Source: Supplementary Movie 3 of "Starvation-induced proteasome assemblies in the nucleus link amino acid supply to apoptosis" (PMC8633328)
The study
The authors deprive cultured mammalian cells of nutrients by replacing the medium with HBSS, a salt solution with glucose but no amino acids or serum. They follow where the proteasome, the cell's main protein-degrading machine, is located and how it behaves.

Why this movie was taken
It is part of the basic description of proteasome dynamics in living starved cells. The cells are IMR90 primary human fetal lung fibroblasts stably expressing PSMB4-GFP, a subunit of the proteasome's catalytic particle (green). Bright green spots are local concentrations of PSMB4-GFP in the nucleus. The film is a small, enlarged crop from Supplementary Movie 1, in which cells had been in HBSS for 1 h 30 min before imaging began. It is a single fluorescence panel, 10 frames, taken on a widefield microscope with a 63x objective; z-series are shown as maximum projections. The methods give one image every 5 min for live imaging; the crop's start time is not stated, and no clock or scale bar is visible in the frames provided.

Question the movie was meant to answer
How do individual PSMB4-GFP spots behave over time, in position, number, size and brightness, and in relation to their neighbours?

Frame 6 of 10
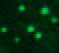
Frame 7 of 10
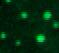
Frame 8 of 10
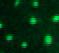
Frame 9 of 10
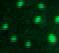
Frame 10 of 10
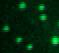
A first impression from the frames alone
Very probable coalescence of two proteasome foci into one lasting body. Seen: two distinct foci in frame 6 are replaced in frame 7 by one larger, brightest focus that stays single through frame 10. The notes found its signal close to the sum of the pair. Established: liquid-like condensates fuse and round up, and proteasome foci under hyperosmotic stress recover after bleaching. Inference: the starvation foci are probably fluid, since a rigid aggregate would more likely leave a lasting doublet. This is the strongest evidence in the movie on the nature of the foci.

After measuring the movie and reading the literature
Two proteasome spots merge into one
In one starved human cell, two neighbouring nuclear spots of proteasome become one spot with about as much signal as both and no visible re-separation for roughly 40 minutes; this is the fusion event the authors published.

When human fibroblasts are starved of amino acids, proteasomes gather into bright nuclear spots. The first reader saw two of these become one. That is really there, once, in one nucleus, and the authors published it as fusion.

What cannot be tested comes first. There is no depth information, no imaging faster than 3 min, and no half-bleached merged body. So mixing, fluidity and cause are untested in this film.

The film is a crop of Supplementary Movie 1, frames 31-40, with frames about 3 min apart. In frame 6 two resolved spots lie about 1.1 um apart (my conversion); in frame 7 there is one, brighter than either. Its fitted signal is 0.86-1.14 of the earlier pair sum for eight frames, and no re-separation is visible for about 40 min. A simple aperture gives a lower figure, 0.77-0.85 of the frame 6 sum, and the signal falls later, as a neighbour's also does. An isolated spot gained this much in one step in only 6 of 1014 cases, which speaks against one spot simply brightening while its neighbour vanished. Stacking in depth is less likely because the images are maximum projections, though widefield blur weakens that.

I also asked whether mergers outnumber splits. Changes with near-additive signal do, 8 to 1, and the scan found this event unprompted. But at stricter detection it is 6 to 3, and counting all two-to-one changes there is no excess, 53 against 59. By eye, 5 of the 8 look clear. Movie 11 showed no excess. This is weak support, not an independent repeat.

The reader's step from fusion to fluidity is therefore only partly supported. Brief elongation after merging lies at about the 95th percentile of ordinary spots, and a stuck doublet is not excluded. FRAP and hexanediol sensitivity are the better evidence for dynamic condensates.

In the paper, Fig. 5e marks this pair with white arrows at the matching times, and Fig. 5f-g quantify fusions. Fig. 8j shows droplet fusion in vitro. Coalescence of nuclear proteasome foci under hyperosmotic stress is the nearest other report.

One small thing is left. The other fusion marked in Fig. 5e, by red arrows, shows no signal gain (4632 before, 2627 after) and may be a change of spot identity, though a faint spot must then have vanished.

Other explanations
(1) Overlap in depth, about 0.06. For: 2D display, no z data, widefield blur can add signal; two-to-one changes overall are no commoner than the reverse (53 v 59), so many such changes are crossings or detection loss. Against: Methods state maximum-intensity projection, which would not sum in-focus stacked bodies; no visible re-separation for about 13 steps. (2) One focus dissolves or leaves focus while the other grows, including ripening, about 0.05. Against: a gain of 1.7-fold or more in one step occurred in 6 of 1014 isolated spot-steps, and it would have to coincide with a neighbour's loss. (3) Tracking swap or display artefact, about 0.01; the surrounding pattern is preserved across the step. Within coalescence: (4) adhered but unmixed doublet, about 0.2 of the 0.88. For: elongation 1.33 in Movie 1 frame 38. Against: marginal against ordinary spots, near round in frame 40; two-spot fits unstable.

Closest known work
PMC8633328 (source, opened): same event, same interpretation, with frequency and intensity quantified. Left over: additivity for this single event and the single-spot null, which I did not see in the passages read. PMC8467775 (nearest other paper, opened at passages): nuclear proteasome puncta under NaCl hyperosmotic stress coalesce, enlarge and fall in number, with FRAP recovery over about 20 min; different stress, foci move to the nuclear edge. PMC11911490 (opened at passages): review listing SIPAN, and senescence foci (SANP) with foci fusion and FRAP. PMC11920827 (not opened, abstract opening only): yeast condensates during dissolution.

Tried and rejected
Merger-over-split excess as strong proof: dropped. It is 8 to 1 at the main setting, 12 to 2 or 3 and 10 to 4 with looser flux limits, 6 to 0 or 1 and 4 to 2 with tighter ones, 6 to 3 at strict detection; settings are not independent, and all two-to-one changes show no excess (53 v 59; 62 v 69 and 66 v 64 in the rerun). On inspection, mergers at Movie 1 frames 30, 33, 36, 44 and 49 look clear, 19, 42 and 45 do not; the one split is a three-spot cluster and unclear. Rounding after fusion: within ordinary spot shapes. Lasting doublet: fits unstable. Movie 11 repeat: no excess. Contact does not always lead to merger: a pair 8.4-8.7 px apart in Movie 1 frames 40-41 stayed two through frame 43. One scan returned no output and was rerun.

